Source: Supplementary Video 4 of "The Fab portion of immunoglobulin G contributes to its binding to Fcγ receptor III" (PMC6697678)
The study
The authors use high-speed atomic force microscopy (HS-AFM) to watch single IgG1 antibodies, or their Fc fragments, interact in real time with the human receptor FcγRIIIa, and measure how long each stays bound. No cells are filmed, only purified proteins in buffer.

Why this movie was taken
It is one of three movies (4-6) of Fc fragments, made by papain digestion of IgG1; movies 1-3 show the intact antibodies. The Fc should come from PMF37 (human), trastuzumab (humanized) or rituximab (mouse/human chimeric); which one is not certain for this file. The soluble extracellular part of FcγRIIIa is fixed by its C-terminal His tag to nickel-coated mica. Single panel, tapping mode, room temperature, pH 8.0 buffer. There is no fluorescent marker; in this kind of image brighter normally means higher. The authors score binding from bright spots appearing or disappearing. The printed clock runs from 0.2 s to 121.4 s; no scale bar is visible in the frames supplied.

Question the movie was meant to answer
Do Fc fragments bind to the immobilised receptors, and for how long does each stay?

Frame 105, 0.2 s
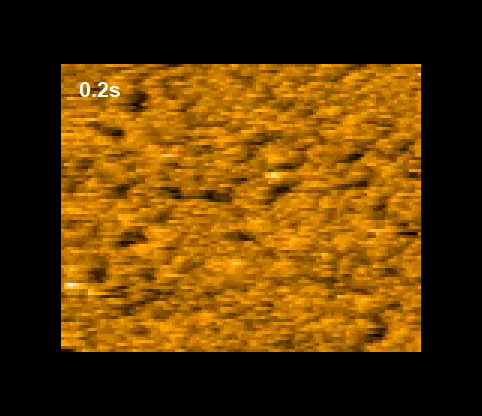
FcγRIIIa is the receptor through which natural killer cells and macrophages sense antibody-coated targets. Its extracellular part is two immunoglobulin-like domains, of which the membrane-proximal one grips the lower hinge and upper CH2 domains of IgG. From structural work, one receptor sits asymmetrically across both Fc chains (PMC9484259), so binding is one to one, and the Fc glycans at Asn297 tune its strength. Single contacts are fairly weak and reversible; on cells, signalling needs many receptors clustered by antibody-coated targets. Here the C-terminal His tag holds the receptor to nickel-mica roughly where its membrane anchor would be, probably leaving many binding faces reachable. The opening title names the partner as the Fc fragment of rituximab, scanned every 0.2 s. Papain has removed the Fab arms, so the experiment asks whether Fc alone docks, and how long each complex lasts.

At 0.2 s the receptors appear to form a crowded, nearly continuous layer, with a fine bumpy relief broken by small low patches that are probably gaps or sparser packing. No Fc is convincingly docked yet. The few tall points, one beside a gap near the centre and others at one edge, span only a scan line or two; they could be Fc fragments touching briefly, loose protein or tip noise. A bound Fc should form a fuller spot that persists at one place over successive scans.

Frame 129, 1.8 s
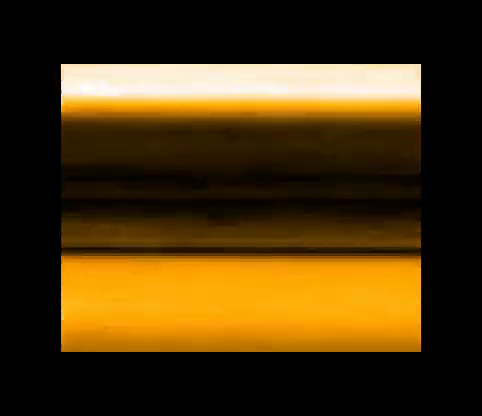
The receptor layer cannot be read at this moment, so nothing can be said about Fc binding. Until about 0.6 s FcγRIIIa kept its crowded relief and several low gaps stayed in place, as expected if the His tags hold most receptors. Short tall streaks came and went without lasting at one site, so none counts as a bound Fc.

From 1 s the apparent height swings in bands across the full scan width, and the bands differ in every scan. Molecules a few nanometres across could not rise and fall together like this; the tip or its height feedback has been disturbed, not the proteins. A likely cause is Fc solution being added to the buffer, though the frames do not show that directly. If so, my earlier suggestion that the tall points at 0.2 s were Fc touching down is probably wrong, and those scans are the receptor-only baseline. Fc would then have to diffuse and mix before docking, and spots that persist once the relief returns would be the test.

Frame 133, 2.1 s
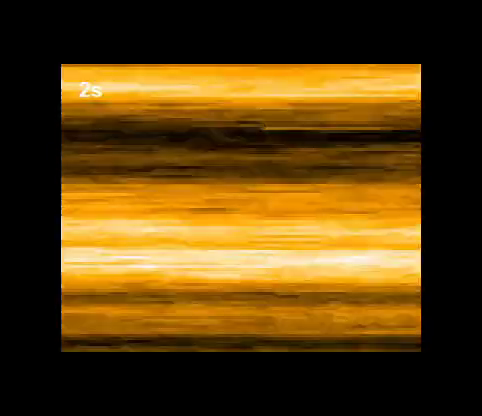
The receptor layer is still unreadable at 2.0 s, so Fc docking can be neither claimed nor excluded. Height still swings in bands across the whole scan, but the smooth bands of 1.8 s are now broken into short streaks along individual lines. The tip is perhaps starting to touch the protein surface again. None of the streaks builds into a rounded spot over successive lines, and neither the bumps nor the gaps of the FcγRIIIa layer can be recognised, so the streaks should not be counted as Fc fragments.

If Fc was added during this disturbance, its arrival would probably depend on how well the liquid was stirred. A protein of about 50 kDa diffuses only some tens of micrometres in a few seconds, so without flow Fc would take far longer to cross millimetres of buffer. The first Fc to dock could therefore go unseen here, leaving the start of its bound time unknown.

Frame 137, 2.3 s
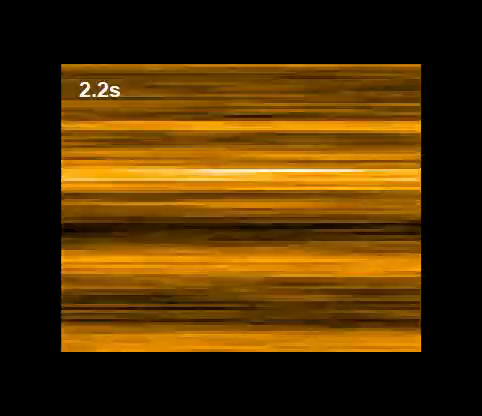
FcγRIIIa still cannot be read at 2.2 s, so this interval shows neither Fc docking nor its absence. Full-width height bands persist in a new arrangement, now narrower and with fewer extremes. That may mean the disturbance is easing, but one scan is no larger a change than the earlier flicker. No bump or gap of the receptor layer has returned, which weakens my suggestion at 2.0 s that the tip was touching protein again. The tallest streak is only a line or two thick and much too long for one Fc, so it is not a docking event.

About 1.2 s have now gone unseen. Any Fc that bound and left within that time would be missed. One that bound and stayed would still be useful: if release is a single random step, its remaining time on the receptor does not depend on how long it has already been there.

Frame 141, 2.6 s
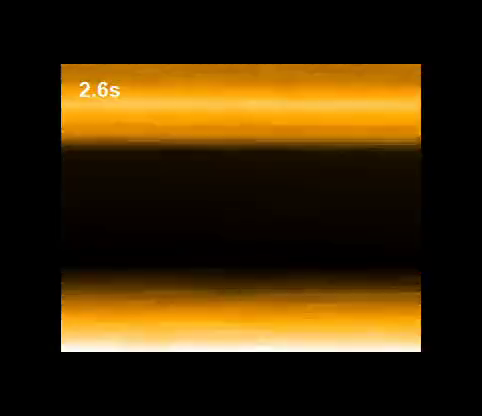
FcγRIIIa remains hidden at 2.6 s, so the Fc question gains no evidence. The short streaks of 2.2 s have given way to one broad, smooth swing: the apparent height drops so far that the middle of the scan has almost no detail, then climbs to its highest at the lower edge. The low zone runs straight across the full width, so it is not a patch where receptors have left the mica, nor is the high edge a row of docked Fc. My suggestion at 2.2 s that the disturbance was easing now looks wrong.

The tip has probably lost steady tracking, perhaps through liquid movement or cantilever bending. If it pressed hard at any point, it could have displaced receptors. When the relief returns, the early gaps reappearing in the same places would argue that the layer survived; new gaps could reflect lost receptors or a shifted scan area. About 1.6 s is now unseen.

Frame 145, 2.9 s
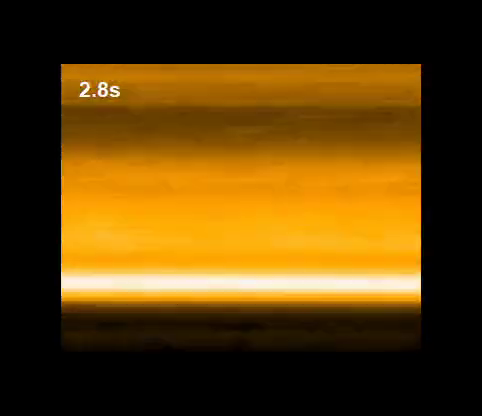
FcγRIIIa is still hidden at 2.8 s, so Fc docking can be neither seen nor ruled out. The deep low zone that filled the middle of the scan at 2.6 s has gone. That region now reads fairly high, and a new tall band drops to a low one within a few scan lines. This supports reading the earlier low zone as lost tip tracking rather than missing receptors, though it does not show that the layer is intact. The tall band runs the full width, so it is not docked Fc.

About 1.8 s are now unseen, which probably costs little. In other studies, Fc binds this receptor at roughly 10⁵–10⁶ per molar per second, so at nanomolar Fc (the concentration here is not given) any one receptor would wait minutes or longer. Across a crowded layer the first docking would come sooner, but most should still fall in the remaining two minutes.

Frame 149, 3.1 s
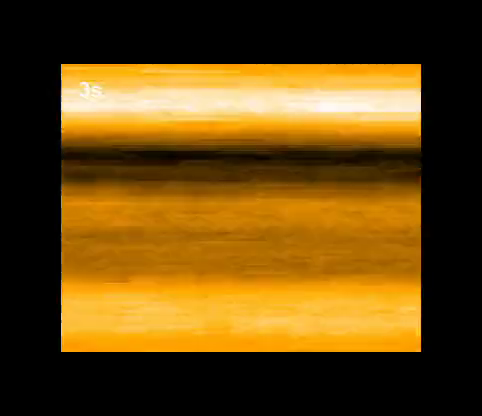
FcγRIIIa is still hidden at 3.0 s, so there is no evidence yet for or against Fc docking. Full-width height bands have rearranged again, with the tallest now near the start of the scan and a sharp low just after it. Fine, short streaks have returned across the middle and later lines, which were smooth at 2.8 s. The tip may be meeting protein intermittently, but similar streaks at 2.0 s led to nothing, and none here forms a rounded spot or matches an early gap.

A docked Fc should add only a few nanometres to the receptor beneath it, a step these swings could easily hide. Spots already present when the relief returns will therefore need comparing with the 0.2–0.6 s baseline. They could be Fc that docked unseen, or loose protein moved by the tip, and their full bound times could not be measured. About 2 s are now unseen.

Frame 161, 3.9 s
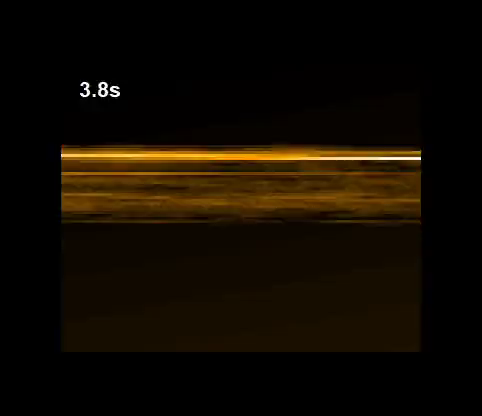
FcγRIIIa is still hidden at 3.8 s, and the tip now seems to have lost the surface for most of the scan, so Fc binding remains untested. The apparent height first went off scale across the whole field. At 3.8 s it is almost flat and low, except for one streaky strip that starts and stops abruptly along the scan lines. Neither flat zone has any receptor texture, so they are not bare mica or a uniform coat of Fc. The strip may be a brief contact with protein, but it contains no rounded spot or recognisable gap. This looks more like tip withdrawal or re-approach than fluid motion alone, though the cause is not shown.

While the tip is off, any Fc present could bind without being knocked away, but a hard re-contact could strip receptors or move the scan to another area. The 0.2–0.6 s baseline may then not match site by site. About 2.8 s are unseen.

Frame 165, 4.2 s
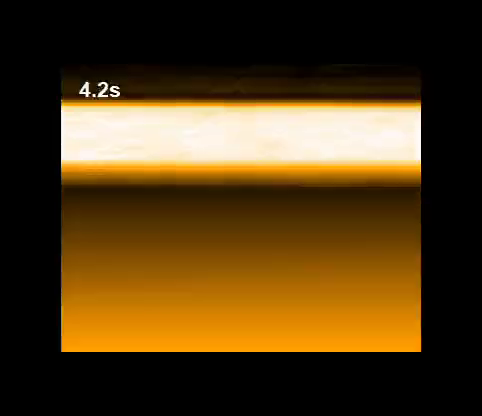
FcγRIIIa is still hidden at 4.2 s, so Fc docking remains untested. Most of the scan is now a smooth, steady rise in apparent height with no protein texture, which fits a tip out of contact while its height control drifts or searches for the surface. That supports the loss of contact suggested at 3.8 s. The very tall strip earlier in the scan spans the full width with abrupt edges, so it is not a mass of docked Fc. Faint mottling inside it could be brief contact with protein, but the height there is near the top of the display range, and an Fc could not be told from a receptor.

The receptors themselves probably stay on the mica unless the tip strikes them, because His tag–nickel attachment does not depend on tracking. About 3.2 s are now unseen, so very brief bindings during this gap are lost from the record.

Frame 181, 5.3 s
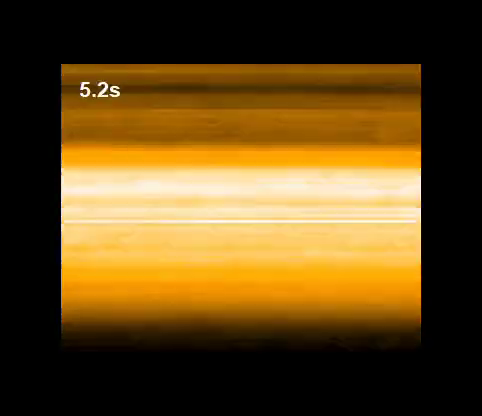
FcγRIIIa is still hidden at 5.2 s, so Fc docking remains untested. At 4.6 s a fine mottling lay across much of the scan, which may have been a brief touch on protein. Its texture, however, does not match the layer seen at 0.2–0.6 s, no early gap can be found in it, and no rounded spot stands out, so it is not evidence that the layer came back. By 5.0 s smooth swings had replaced it, and 5.2 s shows only faint streaks within full-width bands. The tip may be meeting the surface off and on, but the receptors cannot yet be read.

About 4.2 s are now unseen. In other studies, Fc often stays on this receptor for seconds to tens of seconds, longer when its glycan lacks core fucose. If the mean stay here were 10 s, about a third of any complexes formed at the start of the gap would already have come apart.

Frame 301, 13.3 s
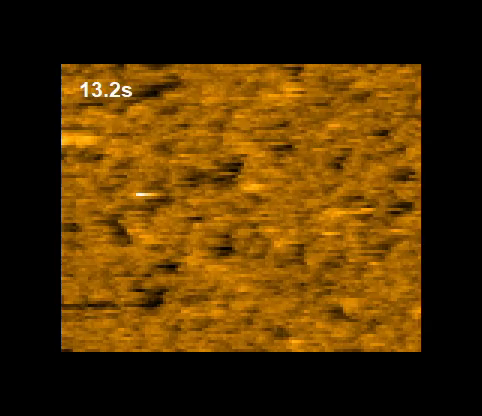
FcγRIIIa is back in view by 5.8 s, and Fc may now be making short stays on it. The relief matches the layer of 0.2–0.6 s, displaced by about 7% of the scan width, so the same patch of receptors survived the disturbance, as firm His-tag anchoring would allow. My worry that re-contact might strip the layer was too pessimistic. Through 6.2 s the layer carries almost no tall spots. One is cut by the scan edge at 5.8–6.4 s; that place lay outside the early view, so it may be an Fc that docked unseen or a tall object that was always there.

The first clear arrival comes at 6.6 s. A compact tall spot in the earlier part of the scan is present to 7.0 s, missing at 7.4 s, back at the same place at 7.6–7.8 s and gone by 8.2 s. It could be one Fc rocking under the tip, or two quick visits to one receptor. A spot beside a gap lasts only 6.8–7.0 s, and another near a gap from 8.2 to about 9.2 s; these could be Fc touching down or loose protein landing on exposed mica. Another tall feature recurs at the opposite edge from 7.4 to 13.2 s, but streaking makes it less certain. The one-line streak at 13.2 s does not count as docking.

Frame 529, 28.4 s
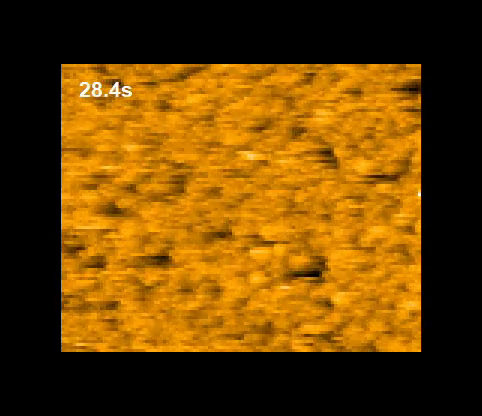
FcγRIIIa now appears to hold an Fc for about 9 s and then release it, the strongest docking candidate so far. One compact tall spot keeps its site from 17.2 to 26.0 s and is gone by 26.2 s, leaving ordinary receptor relief. It weakens at 18.2 and 25.2 s but recovers in the next scans, which could be rocking under the tip or a very fast exchange. Fainter contacts at the same site between about 14 and 16.6 s may be earlier visits to this receptor. Release was probably thermal, though a tap from the tip could have helped.

Other contacts are shorter. A full spot higher in the layer stays for about 2 s (17.2–19.4 s), one nearer the right side for a little over 1 s (24.2–25.4 s), and one near 21 s for only a scan or two. A tall point cut by the scan edge recurs from 24.4 to 28.4 s. It sits at the same place on the layer as the edge spot of 5.8–6.4 s, so drift has probably brought an older complex or fixed object back into view, rather than a new Fc arriving. The whole layer's brightening is more likely display scaling than Fc coating it, because gaps remain and tall spots stay few.

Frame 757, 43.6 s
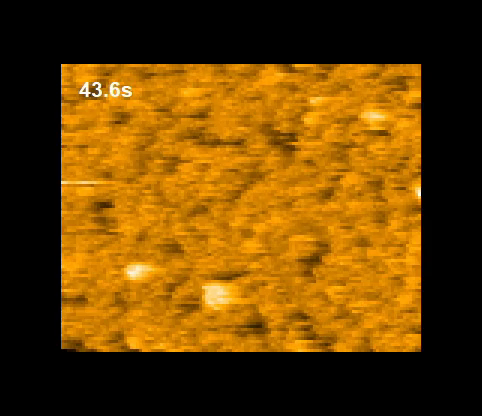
Fc is probably occupying more of the FcγRIIIa layer now, and one complex is outlasting the stay of about 9 s seen earlier. A compact tall spot arrives at 30.6 s, toward the lower left, and holds its site through 43.6 s, so its stay is at least 13 s if it is one molecule. It broadens at 33–35 s and weakens at 35.8 and 41.2 s without vanishing, which could be an Fc rocking under the tip, or a neighbour docking and leaving. The edge spot is also back, at 34–38.6 s and again from 41 s, at the same place on the layer; between those times the view shifted away from it. Its arrival has never been seen, so it could be a long-lived Fc or a fixed tall object.

Other visits last one to a few seconds. One high in the layer stays from 34.8 to 36.4 s. Nearer the lower centre, successive spots at 34.8–37.4 s, 38–39.8 s and from 40.2 s each sit in a different place, suggesting either successive Fc on different receptors or one loosely held molecule hopping. The last of these is still there at 43.6 s, after more than 3 s, but clearly broader than before, perhaps because a second Fc has joined it; it should not be scored as one complex at that moment.

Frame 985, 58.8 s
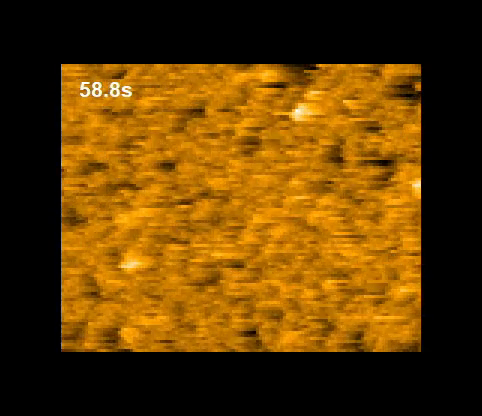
Fc is still gathering on FcγRIIIa: the layer carries about three tall spots per scan in this interval, against about one before 13 s and two to three from 28 to 43 s. The complex toward the lower left keeps its place through 58.8 s, stretching its possible stay to about 28 s, although it is smaller at the end and an unseen exchange at that receptor cannot be excluded. The spot at the right edge of the scan also persists, half out of view.

A further complex forms in the upper part of the layer. Its site shows no tall spot until 48.4 s, holds a weak one from 48.4 to about 49.4 s, and carries a full one from 49.8 through 58.8 s, at least 9 s. The weak start may be a first loose contact that settled, or one brief visitor followed by another.

Brief contacts continue alongside. The broad feature of 43.6 s is gone by 44.2 s, ending a stay of about 3.6 s. A full spot in the upper middle lasts only from 50 to 51 s, and one low in the layer from 53.8 to 56.2 s, ending at the scan edge, so it may have left view rather than the receptor. Such uneven stays fit random single-step release, though differing Fc glycans or nonspecific sticking could also contribute.

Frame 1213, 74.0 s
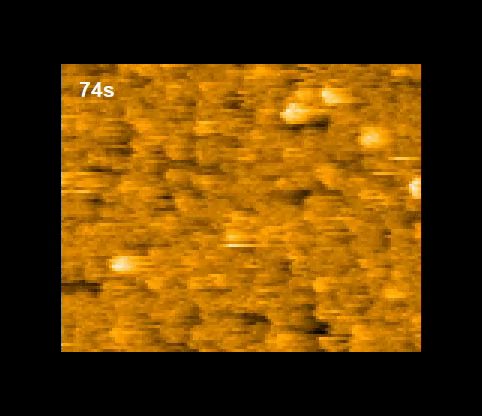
Fc keeps building up on FcγRIIIa: three tall spots at 58.8 s have become five at 74 s, and the average over this interval is between four and five. Arrivals outpace losses, as expected while binding is still approaching balance.

The lower-left complex has kept its site for up to 43 s and the upper one for about 24 s; the spot at the right edge of the scan is visible throughout. A new Fc candidate docks in the upper right at 59.8 s, on a site that was plain receptor relief until then, and remains at 74 s, about 14 s so far. Another appears beside the upper complex at 71.4 s and stays. The long-lived spots shift slightly together with the relief beneath them, which means scan drift rather than hopping.

Weaker contacts right of the lower-left complex fade within about 5 s, and a faint bump beside the edge complex comes and goes between about 63 and 71 s. The lower-left complex stretches at 71.6 s and is compact again at 74 s, perhaps a brief neighbouring Fc or tilting. Such long stays could be tight binding, but unseen exchange or nonspecific sticking remains possible.

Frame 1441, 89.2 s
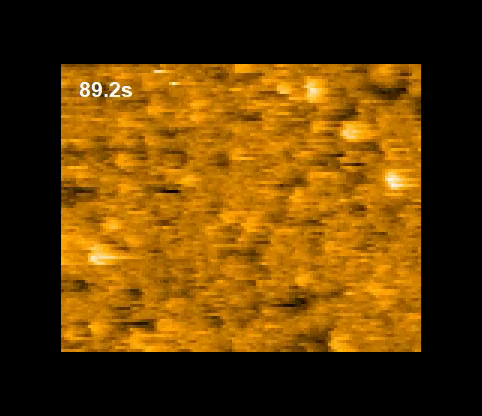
Fc turnover on FcγRIIIa now looks mixed, with a few long-lived complexes alongside brief contacts, and the first long stay has been seen from start to finish. The older of the two neighbouring upper complexes, docked since 49.8 s, is full at 75.6 s and gone by 76.2 s, a stay of about 26 s, while its neighbour stays put. The lower-left complex has kept its site for up to 58 s, the upper-right one for about 29 s, and the former edge spot also persists, now as a full spot. All drift together across the scan, so they are not hopping. Four to five spots per scan, as in the interval before, suggests that build-up has stopped and gains and losses are now nearly balanced.

Two full spots seen at 76.4 s are gone by 79 s, and others near the edges at 81.8 and 86.6 s are equally brief. These could be weak or misoriented contacts, while the long stays may be proper docking. The lower-left complex dims several times between about 83.8 and 86.6 s, then recovers, consistent with rocking or with release and fast recapture, which a crowded receptor layer could favour.

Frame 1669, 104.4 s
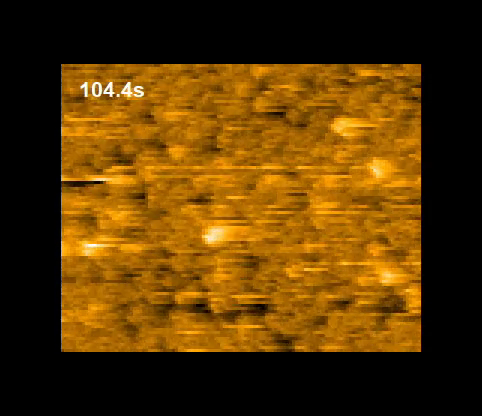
Fc continues to exchange on FcγRIIIa, and a second long-lived complex ends in view. The uppermost of the four persistent spots is full at 98.8 s, still present at 99.0 s and gone by 99.4 s. The neighbouring complexes moved only slightly, so drift did not carry it out of view. It had held the same site since 71.4 s, so it stayed about 28 s with both ends seen.

The other three remain; the lower-left complex has now held its site for up to about 74 s, barring unseen exchange. Its dimming and streaking at 104.4 s may be tip noise or loose holding, not release.

Shorter visits fill the space between. One docks toward the lower right at 100.2 s and one near the centre at 101.4 s, and both are present at 104.4 s. Another beside the lower-left complex lasts about 2 s, from 102 to 104.2 s. Two more, in the upper right (93.8–95 s) and left of centre (99–99.8 s), last about a second each. Four to five spots per scan still fits near-balance, with brief encounters probably failing to settle into the full Fc–receptor interface.

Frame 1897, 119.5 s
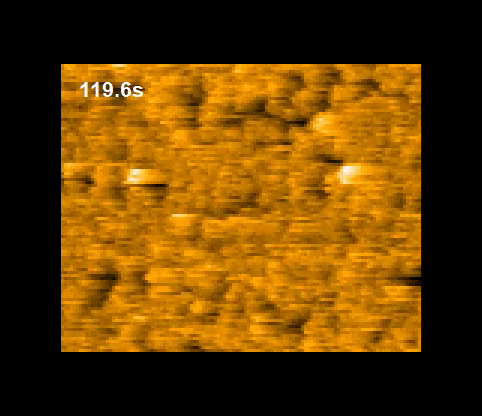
FcγRIIIa now carries fewer Fc, falling from nearly five tall spots per scan to under three, so releases are outpacing arrivals. The complex toward the lower left is the main loss. It keeps its site until about 105.4 s, a stay of roughly 75 s from its arrival at 30.6 s, barring unseen exchange. From 105 s a second spot stands just beside it, toward the scan edge; both are present for about half a second, then only the neighbour remains, until 107 s. The site itself stayed in view, so this was replacement, a short hop or dragging by the tip, not drift out of the scan.

The two complexes on the right side of the layer persist through 119.6 s: the upper one has held for about 60 s, the lower one longer. They still drift with the layer, though the gap between them narrows by about a tenth, which could be scan distortion or a slight shift to a neighbouring receptor.

Other contacts were shorter. The central spot is gone by 104.6 s after about 3 s, and the lower-right one by 106.6 s after about 6 s. A weak spot beside the upper complex comes and goes from 112.6 to 118.2 s. On the left, one Fc candidate stays from 118 to 119.4 s, and a full spot at a different place appears at 119.6 s. Fewer arrivals could mean less free Fc, or receptors or tip changing with time; the frames do not say which.

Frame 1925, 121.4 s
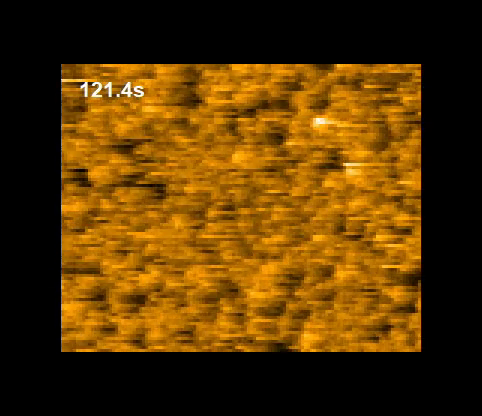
Fc ends the recording at two extremes of contact with FcγRIIIa: encounters lasting a fraction of a second, and complexes lasting a minute or more. The full spot on the left at 119.6 s is absent from its site at 119.4 s and again at 119.8 s, so it is a single-scan contact and not a third complex. Another, in the lower centre, shows only in the 120.6 s scan. Both look more like glancing contacts, or loose protein swept by the tip, than settled Fc–receptor interfaces.

The two right-hand complexes hold their sites. The upper one has been there since 59.8 s, about 62 s, barring unseen exchange. The lower one has been in view at the former edge site since about 41 s, roughly 80 s, and its arrival was never seen. It shrinks at 121.2 s and is a faint, streaked remnant at 121.4 s, perhaps starting to release. The upper one also narrows as the scan becomes noisier, so neither ending can be scored.

The movie therefore supports reversible Fc docking without Fab arms, with a wide spread of stays. Without a blocked-receptor or Fc-free control here, nonspecific sticking remains possible, and the longest stays are only minimum values.

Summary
FcγRIIIa binds the lower hinge and upper CH2 region of IgG, one receptor per Fc, so antibody-coated targets can activate immune cells when many weak contacts cluster. Here rituximab Fc meets His-tagged receptors that form a crowded layer, seen without convincing Fc at 0.2–0.6 s. From 1 s tip tracking fails, probably during Fc addition, since the companion movies open with a similar loss. The layer returns by 5.8 s with the same relief, displaced by about 7% of the scan width, so the receptors survived.

Fc spots first appear at 6.6 s and build up, from about one per scan before 13 s to between four and five from 59 to 104 s, then under three. One holds its site from 17.2 to 26.0 s. Another docks at the lower left at 30.6 s and is gone after about 105.4 s. Two neighbouring upper complexes last 49.8–75.8 s and 71.4–99.0 s. One on the right docks at 59.8 s and is weakened but present at 121.4 s. A second right-hand spot, first seen clipped by the scan edge, also lasts to the end; its arrival was never seen. Contacts of a few seconds or less come and go throughout.

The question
Largely answered. Fc probably binds immobilised FcγRIIIa reversibly without Fab arms: compact tall spots arrive on plain receptor relief, hold their places while the layer drifts beneath the scan, and leave. Stays with both ends seen are a single scan (119.6 and 120.6 s), about 1–3 s for many, about 6 s (100.2–106.2 s), 9 s, 26 s, 28 s and about 75 s. Two are unfinished: at least 62 s, and roughly 80 s for the former edge spot.

Exchange within one or two scans at a site would be missed, and a tip can itself break complexes: in other work HS-AFM disrupted even single streptavidin–biotin bonds (PMC7496922). Height alone does not identify Fc, and no blocked-receptor control is shown. The former edge spot in particular could be a fixed object, because its site was already occupied at 5.8 s. About 5 s, including 2.8 and 5.2 s, are unreadable.

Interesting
First, contacts of a second or so coexist with stays of 26–75 s. They could be failed encounters versus full docking, rare Fc glycoforms lacking core fucose (rituximab is at least 90% fucosylated, PMC9279668), or nonspecific sticking. The spread is clear, its cause unknown. Survival curves from every scan, using Fc of defined glycosylation and receptors blocked with an anti-CD16 antibody, would separate these.

Second, some sites dim and recover (lower left, 84–87 s), and extra spots appear beside occupied sites (71.4, 105 and 112.6 s). At 105 s the newcomer outlasts the original. Fc may be recaptured by neighbouring receptors, much as clustering could prolong binding on a cell, though rocking, tip dragging or noise is equally plausible. Confidence is low. Sparser receptors, or excess soluble receptor to catch released Fc, should shorten these stays if recapture matters.

Third, Fc occupies only a few sites in a crowded layer, and occupancy falls after 104 s. Fc may be dilute or becoming depleted, or many receptors may be badly oriented or sterically hidden. The sparse occupancy is clear, the reason is not. Titrating Fc and varying receptor density and tip force would distinguish these.

